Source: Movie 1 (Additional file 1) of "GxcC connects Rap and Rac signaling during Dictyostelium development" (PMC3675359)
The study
The authors ask how the small G-proteins Rap and Rac are related in the social amoeba Dictyostelium discoideum, using live imaging, protein-binding assays and gene knock-outs.

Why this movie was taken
It is the wild-type (AX3) control of a pair; the other movie shows cells expressing constitutively active RapA. Cells were starved for 4 h, then given cAMP pulses every 6 min for 2 h (the figure legend gives 3 h plus 2 h), moved to a glass-bottom dish and covered with a thin layer of 0.4% agarose. No stimulus during filming is mentioned. Green is CRIB-GFP, the CRIB domain of PakB, which binds the active form of Rac. It is imaged by TIRF, which lights only the layer next to the glass. Dark blue is brightfield. Single panel, 83 x 83 µm (about 0.24 µm per pixel), 1 image per 2 s. The file has 901 frames but only about 451 distinct ones, so many are probably repeats; no clock or scale bar is mentioned.

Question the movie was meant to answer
Where in moving wild-type cells is the active Rac reporter found, and how does its distribution change over time?

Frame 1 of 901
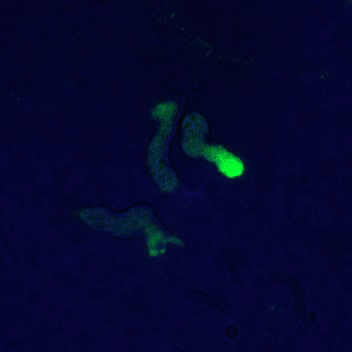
These are Dictyostelium amoebae that starvation and cAMP pulses have pushed into the aggregation-competent state, in which cells become elongated, keep a stable front and rear, and crawl quickly. In such cells, Rac that has bound GTP is known to recruit effectors, including PakB and the SCAR/WAVE complex, which drives branched actin growth through Arp2/3 and pushes the front out, while myosin II contracts the rear. CRIB-GFP is a soluble probe that binds active Rac, so it should gather wherever Rac is switched on. The movie asks where that happens in wild-type cells and how long each site lasts, as the baseline for cells with constitutively active RapA.

Three cells, roughly 20–30 µm long, are already polarised, each with reporter concentrated at one end and a dim body behind it. One has a single, intensely labelled blunt lobe; its neighbour has a weaker, broader cap. The third carries signal into a forked end, suggesting competing protrusions. These ends are probably the fronts, but only movement will confirm it. Because TIRF sees only the layer near the glass, closer contact or more cytosol there could add to the contrast, and differing expression could affect comparisons between cells.

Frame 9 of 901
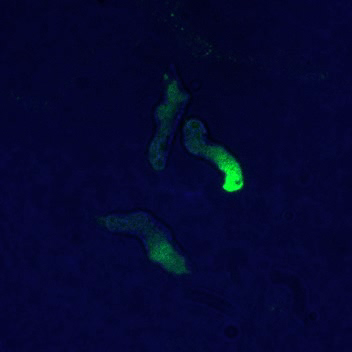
The labelled ends are confirmed as fronts: they extend in all three cells, and two of the dim rears follow by about 3–6 µm, so active Rac probably sits where actin is pushing the cell forward. The fronts are also being remodelled within seconds. The cell beside the brightest one has extended beyond its earlier cap into narrow, irregular projections. The old cap remains as a side bulge with weaker reporter, while signal has spread into the new front, as expected if Rac is switched off at old sites and on at new ones.

The forked cell has settled on one broad front, supporting the idea of competing protrusions. Its reporter is now strongest slightly behind the tip, so part of that signal may be cytosolic probe or closer contact in TIRF. The brightest cell extends and bends its front while its rear stays in place, so here protrusion runs ahead of rear retraction. A small dark spot within that front could be a vesicle excluding the probe or a local gap in contact.

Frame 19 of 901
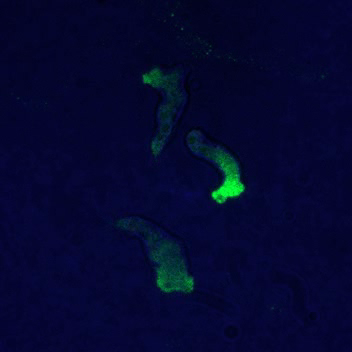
Each cell is steering by remaking its front while its rear keeps retracting, and active Rac probably marks whichever protrusion is advancing. The cell beside the brightest one turns sharply. An isolated reporter spot appears beside its front, perhaps the tip of a projection touching down into the TIRF layer, and then becomes a strongly labelled lobe joined to the body. The former leading end stays dim, as expected if the new site now wins.

The formerly forked cell pushes out a rounded lobe, splits it into two labelled knobs, then merges them into one broad front. Its reporter has moved from behind the tip to the leading margin and corners. Bulk cytosol alone would not readily explain this, so Rac activation at the edge is more likely, although changing contact could contribute.

The brightest cell flares to both sides, then extends mainly one side, while the other corner stays labelled, so the losing site has not yet switched off. A dark-centred ring at its new tip could be a small membrane cup or a gap in contact.

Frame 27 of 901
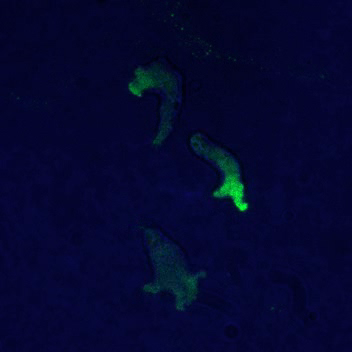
The cells now show that a protrusion's fate is decided late: an active-Rac site that looked like the loser can still take over. In the brightest cell, the corner I described as losing is the one that wins. Both sides first send out small knobs, then that corner's knob lengthens into a strongly labelled lobe while the previously favoured side dims and stalls. Local positive feedback, with competition for shared Rac activators or actin machinery, could produce this switch.

In the broad cell, reporter first lines almost the whole leading margin, then breaks up as the front splits into separate projections. Its signal also weakens, probably through falling Rac activity, although looser contact could contribute. Its rear pulls in quickly, briefly trailing a thin thread that may be a retraction fibre.

The turning cell drops a brief side projection and bends its new front back toward its rear, with reporter concentrated at the tip. Its old front rounds off, supporting the earlier reading that the new site won.

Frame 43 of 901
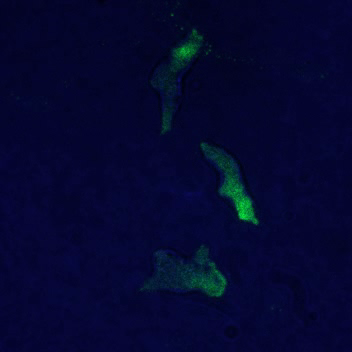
The cells abandon established fronts and build new ones elsewhere, so active Rac seems to mark short-lived commitments. In the turning cell, the bent front that I said had won loses its reporter first and stalls. Only then does a separate spot appear beyond the opposite side of the bend and join the body as a strongly labelled lobe. That order suggests the old site decayed before being outcompeted, unless the new projection began above the TIRF layer, as its isolated touchdown hints.

The broad cell is pulled two ways: one side projection swells into a labelled lobe while the middle one disappears. The lobe then dims to a narrow tail as the opposite side expands and absorbs a newly contacting disc. Reporter rims this new front, favouring local Rac activation over bulk cytosol.

The brightest cell keeps its direction, narrowing a knobbly tip into a point. Its losing corner shrinks to a bump, probably because Rac activity there faded.

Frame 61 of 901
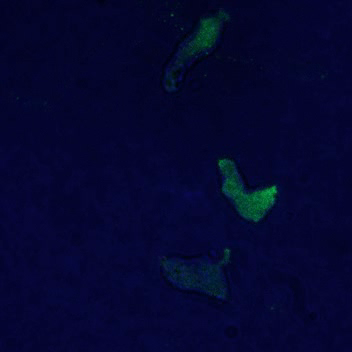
The cells replace fronts in two ways. The broad cell loses its front before starting another: its rimmed margin breaks up, reporter withdraws to one corner, then that corner narrows, dims and stops advancing. Only afterwards does a thin, labelled finger grow from the opposite corner. Because the body still shows in TIRF, complete detachment is unlikely and Rac probably switches off, although looser contact may contribute. This repeats the decay-first order seen in the turning cell.

The brightest cell instead splits a live front. Its pointed tip sprouts a side knob, both become strongly labelled, then the side branch widens while the original dims and is absorbed. The cell bends sharply, with reporter strongest along the new leading edge, suggesting that competing sites share limiting activators or actin machinery.

The turning cell consolidates its new front. Its rear pulls in by about 10 µm and the old bulge disappears, straightening the cell. Its reporter spreads and weakens even as it advances, so reporter intensity does not simply track speed.

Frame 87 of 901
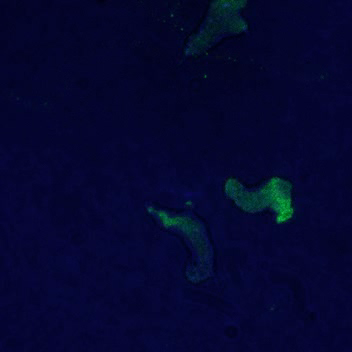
The broad cell fully reverses: its thin finger becomes the new front, and the old front ends up in the rear. The finger's tip widens into a labelled cap and the dim body narrows behind it. The old leading corner pulls in only once this front is well established, so active Rac probably picks the site before rear contraction follows. The tip forks, merges, then veers into a tapering projection, leaving a labelled spot beside it. Earlier spots grew into lobes, but this one has not, so it may be a failed contact or a remnant.

The brightest cell's Rac reporter flares, fades and flares again. A knob lights up intensely and swells, then signal concentrates behind its ruffled margin and spreads. A neighbouring lobe then lights up and takes the lead, so a front can be renewed by a nearby flare without repolarising.

The turning cell's rear advances about 10 µm as its front leaves view. Its side projection stays weakly labelled, suggesting that extension need not carry a strong reporter peak.

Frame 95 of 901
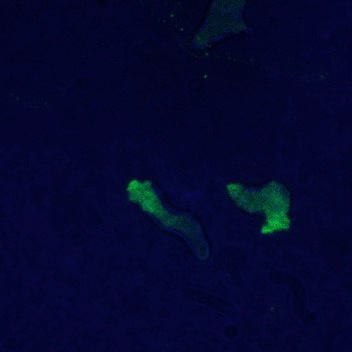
The broad cell commits to its reversed direction, and its new front widens before the old end lets go. The dim tapering tip swells into a strongly labelled bulb, whose margin briefly outshines its centre, then becomes a broad, knobbed front with reporter extending well behind it. Rac activation probably follows the thin extension here, although the tip touching down could also brighten it in TIRF. The hooked rear then becomes patchy, as if peeling from the glass, and is pulled in by about 5 µm, straightening the cell. The isolated spot vanishes without growing, so it was not a new front.

The brightest cell again renews its leading lobe: the narrow tip rounds up, flattens and sends out a side projection. Its rear barely moves, but the tip there sharpens and gains reporter. This could be Rac switching on at a potential second front, or closer contact; only extension would distinguish them. The turning cell's side projection dims and narrows to a point, consistent with a failed protrusion.

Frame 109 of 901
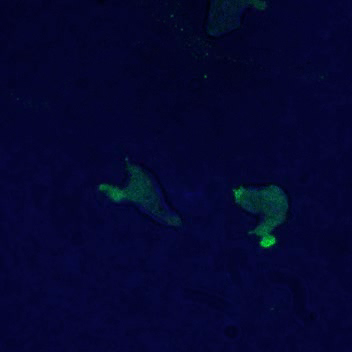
Two cells now choose between paired protrusions, and in both the winner keeps or gains active-Rac reporter while the loser shrinks to a thin spike. In the broad cell, reporter rims the tip, then fades across the front, its peak falling by nearly half within about 6 s. The two rivals appear during this fade rather than after it: a small knob at the tip and an isolated labelled spot beside the front, which soon joins the body as a second knob. That side knob lengthens while the one continuing the old direction dims. Old and new sites therefore overlap here, which fits competition better than decay followed by renewal, unless the side tip began above the TIRF layer. The rear shortens by about 10 µm throughout, so contraction continues while the front is undecided.

The brightest cell first favours one corner of its front, then spreads flat, and the opposite corner buds into an intensely labelled disc. A fresh touchdown in TIRF could exaggerate that flare. Its rear dims, then regains reporter along a spiky margin while drawing in slightly; no second front has formed, so this may be weak Rac activity or closer contact.

The turning cell absorbs its pointed side projection, supporting failure, and a new labelled lobe appears farther forward as its rear retracts.

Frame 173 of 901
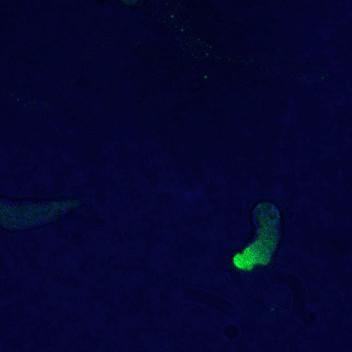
The brightest cell renews its front after losing almost all its reporter peak, and the new patch grows along what was left of the old front. Its disc lengthens into a labelled tongue, so that flare was more than a touchdown. An isolated spot beside the tongue then joins the body as an intense side lobe, while the tongue thins to a spike. The side lobe fades and draws in, and the front's peak drops to about half, with the body's signal unchanged; this suggests that localised Rac activity fell rather than that the whole cell lifted off. The thin spike stays out, however. It regains reporter, fills from its base into a labelled wedge, widens and turns into an intense lobe. The retained spike may therefore have guided the restart, alone or with a wider front-rear bias. The spiky rear loses its reporter and rounds up without becoming a front, while dark, vacuole-like areas appear there.

The broad cell follows its winning side projection, straightens and draws its rear forward about 24 µm. Its losing spike stays nearly fixed to the substrate as the body passes, then disappears. It travels much farther than the brightest cell with weaker reporter, again separating intensity from speed, though expression may differ. The turning cell leaves view, and a labelled front then appears at the same edge, roughly 20 µm away.

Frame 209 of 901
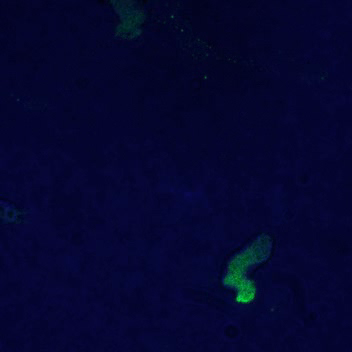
The brightest cell moves forward in a zigzag, with active Rac alternately favouring opposite corners of one front. Its intense lobe opens into a spiky, dark-centred ring that fills again, which fits a transient cup or contact gap; no internalised vesicle is visible. A thin projection then grows from one corner and bends the front toward it. As the reporter weakens there, a tapering projection extends the opposite way, but it shrinks to a blunt corner as a labelled lobe takes over on the first side. Its brightest edge is at the tip, consistent with local Rac activation.

The rear advances about 8 µm meanwhile, so steering does not interrupt translocation. In other work, Dictyostelium pseudopods split mostly in alternating right and left steps, giving fairly straight zigzag runs (PMC2668753); this sequence resembles it.

The cell at the edge, either new or the turning cell coming back, moves in front-first, forks into labelled knobs, then loses reporter after about 9 µm. The broad cell has all but left view, with only its retracting rear still at the edge.

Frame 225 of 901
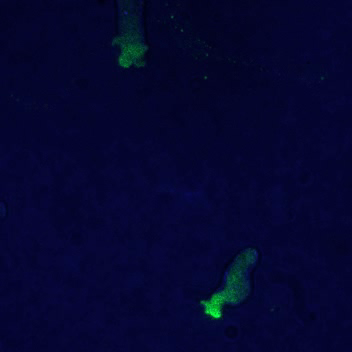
The brightest cell takes another turn in its zigzag by splitting its front and letting the opposite side win. Its lobe first forks into two labelled prongs. Reporter then concentrates in a knob on one side, while the rest of the front rounds off and dims, and the knob grows into a narrow, intense lobe that flares into short spikes. The losing lobe persists as a dim bulge behind it, so Rac activity probably fell there while its contact with the glass remained. A dark spot beside the knob disappears as the lobe extends, fitting a brief cup or a gap between prongs. The rear advances about 4 µm throughout.

The entering cell recovers after its loss of reporter: its front thins to a side projection, then rounds up, brightens and divides into several labelled knobs, moving about 7 µm in the same direction. This second restart from the same end supports a polarity memory that outlasts dips in detectable active Rac.

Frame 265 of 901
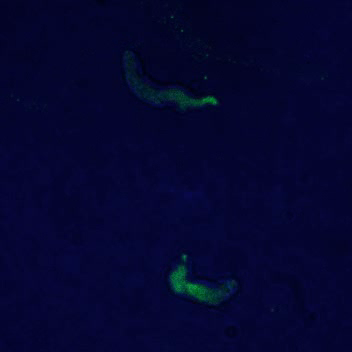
The brightest cell breaks its zigzag by turning twice toward the same flank, bending almost into a U. Active-Rac reporter first spreads back through the lobe; a spiked, concave front then opens on one side while the old tip pulls back into the bend. That front tapers and dims, and knobs sprout beyond it. The one on the inside of the bend wins, its base swelling into a labelled lobe with a spot at the end of a thin neck. Left-right alternation is therefore only a tendency. Reporter filling much of the front half suggests a large cytosolic share. Meanwhile the rear follows by about 9 µm.

The entering cell turns by nearly 90°. Its front bends, loses much of its reporter and forks into two thin projections. One shrinks to a bump; the other lengthens while weakly labelled, and only later does its tip brighten. Extension again precedes the reporter peak, perhaps because Rac activation rises late or the tip settles into the TIRF layer. A spot left where its side knob stood soon vanishes, probably an adhering remnant.

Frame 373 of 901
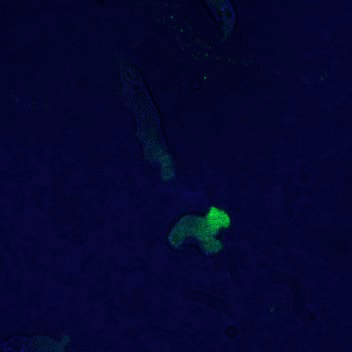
The brightest cell keeps rebuilding its front, and even its most intense active-Rac site is no guarantee of success. Its front first swings between two flanks: a side projection forms, then an isolated labelled spot ahead of the cell is joined and drawn into a thin tip, then the side lobe takes over as that tip shrinks back. The choice flips again when a second isolated spot joins within seconds and becomes an intense finger, leaving the side lobe as a dim bulge. The finger then forks. Reporter collects in the bulbous tip of one branch while the other flattens and dims, yet the bulb soon fades in place. As it fades, another spot appears off a neighbouring corner and becomes an intense lobe within about 4 s. The bulb stays visible in TIRF, so local Rac inactivation is likelier than complete detachment, whereas the spots suggest that new tips often start above the TIRF layer and touch down. The rear advances about 19 µm, briefly trailing a probable retraction fibre.

The entering cell drops its labelled tip, turns behind a new side lobe and heads out front-first, with only its rear still in view. A dim newcomer passes close to its tail, but does not follow. It elongates toward the brightest cell with only weak reporter at its front, again showing that advance does not require a bright peak. Attraction to cAMP from that neighbour is possible, but untested here.

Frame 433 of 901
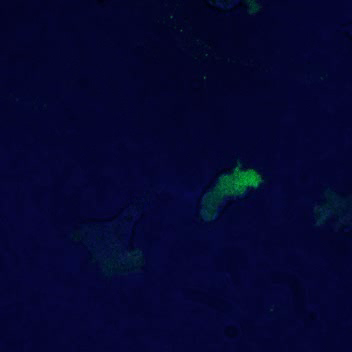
The two neighbours grow toward each other, meet front to front and then part. The brightest cell turns first: labelled spots beyond its front join into an arm pointing at the dim newcomer, whose tip is still approaching. Where they touch, its front breaks into ragged prongs and its reporter peak falls to roughly 60% of the value just before contact. The newcomer forks: the arm along its neighbour shrinks, while the opposite arm lengthens and fans out, and its rear follows by about 30 µm. The brightest cell withdraws its prongs and rounds off, then recovers its reporter peak within about 10 s in a narrow tip. That tip is replaced by an intensely labelled finger pointing away, which becomes a broad front, another restart from the same end.

Contact may have locally suppressed Rac or protrusion, but spontaneous splitting also fits one encounter. Aggregating cells often adhere and follow head to tail; these do not, which weakens the idea of lasting cAMP attraction. Both the new tip and the new finger first show as isolated spots that join the body within seconds, while other spots nearby vanish. They are probably touchdowns from projections above the TIRF layer, of which only some are stabilised.

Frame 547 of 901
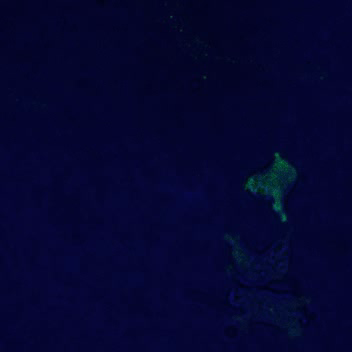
The cells again turn away after close encounters, but this avoidance does not last. The brightest cell first bends its front toward an entering cell, with active-Rac reporter along the facing margin. As they come close, the front forks and the corner pointing away wins, while the entrant turns the other way. The winning corner soon dims, and a thin finger reaches back to the entrant's body, only to be withdrawn within several seconds; a labelled lobe then flares on the free side and fades in turn. The entrant meanwhile meets the earlier dim cell, whose rear has followed its winning side lobe by about 40 µm. After they touch, the entrant abandons its front and puts a labelled projection out on the opposite flank, bending into a U. More than one such encounter makes local contact suppression of Rac or protrusion more plausible, though spontaneous front switching remains possible.

The brightest cell advances its rear about 12 µm, yet apart from that flare its front stands out little: peak signal is about 1.6–1.8 times the cell's typical level, against about 3 before. The body keeps nearly the same signal, so weaker localised Rac activity explains this better than bleaching. It finally sends a thin, beaded finger back toward the pair, first visible as an isolated spot, whose fate is still open.

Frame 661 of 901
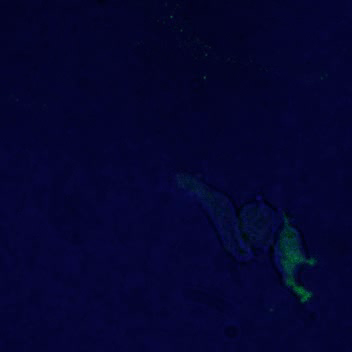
The brightest cell's thin finger becomes its front, so the cell turns back and flows into the path it opened. Active-Rac reporter flares along the finger and in a knob at the opposite end, suggesting two competing sites; the finger wins, and the knob dims and is drawn in. The rear moves about 13 µm, mostly early.

The cell then stalls against the dim pair with fading reporter. A separate labelled spot appears beyond its front, joins it as a short finger, then thins to a side spike as another labelled projection extends. The join supports a tip touching down before its neck enters the TIRF layer.

The dim cells press together, overlapping so closely that their identities are lost, then separate into one elongated cell, leaving with weak reporter at its far end, and one rounded, apparently unpolarised cell. All three tolerated prolonged contact, which weakens my contact-suppression idea, although the new projections still point into free space. Cell–cell adhesion, known in aggregating cells, may hold them briefly.

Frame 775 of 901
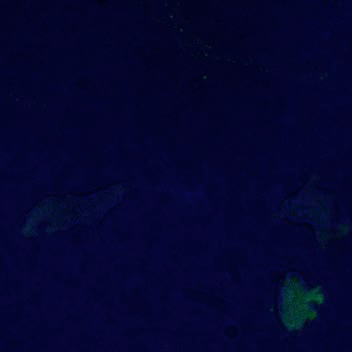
The clustered cells break their contacts and move apart, so any adhesion among them was brief and polarity was readily rebuilt. The rounded cell soon becomes a long arc, with weak active-Rac reporter at the end facing free space. Its roundness was therefore only a pause. It later raises a faintly labelled side projection, which narrows as reporter appears at another tip. The brightest cell's pointed tail lets go and rounds off, and a thin thread on the dim neighbour's near side may be a membrane tether or retraction fibre.

The brightest cell's finger wins over the side spike, swells and becomes intensely labelled. Reporter then favours first one corner, then the other, before spreading as the cell broadens and shortens. Its rear has advanced about 14 µm, and a forked side projection now holds a modest peak, so Rac activity probably became less focused, though flatter contact would also expose more cytosol to TIRF.

The elongated dim cell forks, redirects its front, and draws its rear forward about 33 µm with little reporter, again separating intensity from speed.

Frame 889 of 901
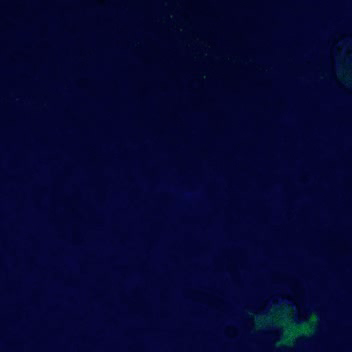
The brightest cell regains a focused front after broadening, then abandons it, so its diffuse state was a pause in polarity. Two opposite sites compete first. Its forked side projection loses one prong, and the other keeps a labelled tip that brightens again before fading. On the opposite flank a labelled lobe forms and shrinks to a stub; an isolated spot beyond it then joins and becomes a finger about 10 µm long, with active-Rac reporter concentrated along it and at the tip. The peak roughly doubles while the body's signal stays level, so the probe is being relocalised rather than the whole contact area brightening. The finger then forks and its reporter fades; the original arm shortens to a ragged spike. A labelled spot appears beneath the opposite side of the body and grows into a lobe that divides into two projections. Rac activation has probably shifted there, though the final winner is unresolved. The rounded rear advances only about 6 µm, as repeated changes of front cost net progress.

Both dim cells leave view with weak reporter; the elongated one bends sharply as it goes. A newcomer travels along the edge, its leading end brightening late before that end passes out of sight, again suggesting that movement does not need a constant strong Rac peak.

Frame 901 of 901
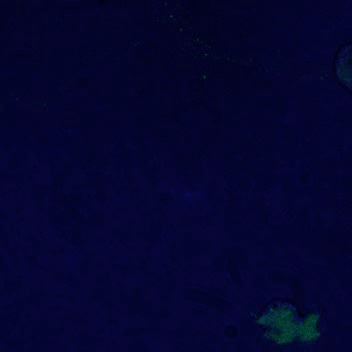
The brightest cell ends the movie undecided: neither of its two new projections becomes a dominant front, and active-Rac reporter spreads out. The reporter first concentrates in the outer arm, whose tip lengthens into a point, then fades there as the arm broadens into a blunt, two-cornered end. The other projection swings back beneath the body and nearly closes the gap between them, so it is absorbed rather than retracted. By the end the reporter is almost even from body to arm, probably because localised Rac activity has fallen and more of the probe is cytosolic, although flatter contact in TIRF could also even out the signal. The abandoned arm draws in about 2 µm, leaving a faint thread, while the rounded rear advances only slightly.

Across this movie, active Rac in wild-type cells appears in short-lived patches, usually at protrusions, that are repeatedly lost, split and rebuilt. Extension can precede a patch or proceed with only weak signal.

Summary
Starved, aggregation-competent amoebae crawl by pushing out a front and pulling in the rear. Active Rac is known to promote branched actin growth at the front, and CRIB-GFP reports where it is. If half the frames are repeats, frame numbers roughly equal seconds and the movie lasts about 15 min.

At the start, three polarised cells carry reporter mainly at one end, and by 9 s extension confirms these ends as fronts. By about 1 min the cells are turning by splitting fronts or losing one before building another. One cell reverses completely by about 1.5 min. From 2 to 3 min the brightest cell nearly loses its reporter peak, then refills a thin spike left from its old front; it zigzags to about 4 min, then turns twice toward one flank. Between 6 and 13 min cells approach one another, turn away, or stay in contact and then separate. The brightest cell ends with nearly even reporter and no dominant front, probably because localised Rac activity has fallen, although flatter contact could contribute. Bleaching is at most a minor factor: the cell's typical signal falls only about 20% over the movie.

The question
The movie answers this largely by description. Active-Rac reporter gathers mainly in advancing fronts, often at tips, corners or margins, while rears are usually dim (frames 1, 9, 209 and 433) and only occasionally labelled (frame 109). This matches other work with the same probe, in which wild-type cells carry it at the leading edge and sometimes at the rear (PMC6926487). Its distribution changes within seconds to tens of seconds: patches flare, split, fade and reappear on another flank or at the same end (frames 19–61, 109–173). In the brightest cell the peak ranges from about six times the cell's typical signal at the start to about 1.6 times in its diffuse phases (frames 133–145, 481–545 and 901). Thin projections can advance with little reporter (frames 87, 249–255). TIRF contact, cytosolic probe and differing expression prevent firm measurement of Rac activity, and only a few cells are followed.

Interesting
1. Cells restart from the same end after the reporter peak almost disappears (frames 133–173, 225, 433). In the clearest case the new patch fills a thin spike that the old front left behind, so the memory could lie in that retained structure, or in wider myosin or Ras/PI3K polarity. I am moderately sure of the pattern and unsure of the cause. Co-imaging those markers with a membrane marker, removing the spike with a laser, and briefly inhibiting each pathway would test it.

2. New fronts appear in two orders. Some thin extensions precede the reporter peak (frames 87–95, 143–149, 249–257). Others first show as an isolated labelled spot that joins the body within seconds (frames 13–15, 37–39, 125–129, 313–317, 369–373, 403–405, 815–819), while some spots vanish (frame 411). The spots are probably tips touching down from above the TIRF layer, so some Rac patches may start before they can be seen here. Confidence is moderate for the pattern and low for the cause. Confocal or light-sheet imaging of CRIB with an actin marker and a volume control would separate these.

3. Cells steer toward neighbours, often turn away after contact, but also tolerate long contact (frames 375–775). Contact could locally suppress protrusion, or spontaneous splitting could explain the turns. Confidence is low. Comparing turning after many encounters with matched isolated cells, and using adhesion-deficient mutants, would test it.

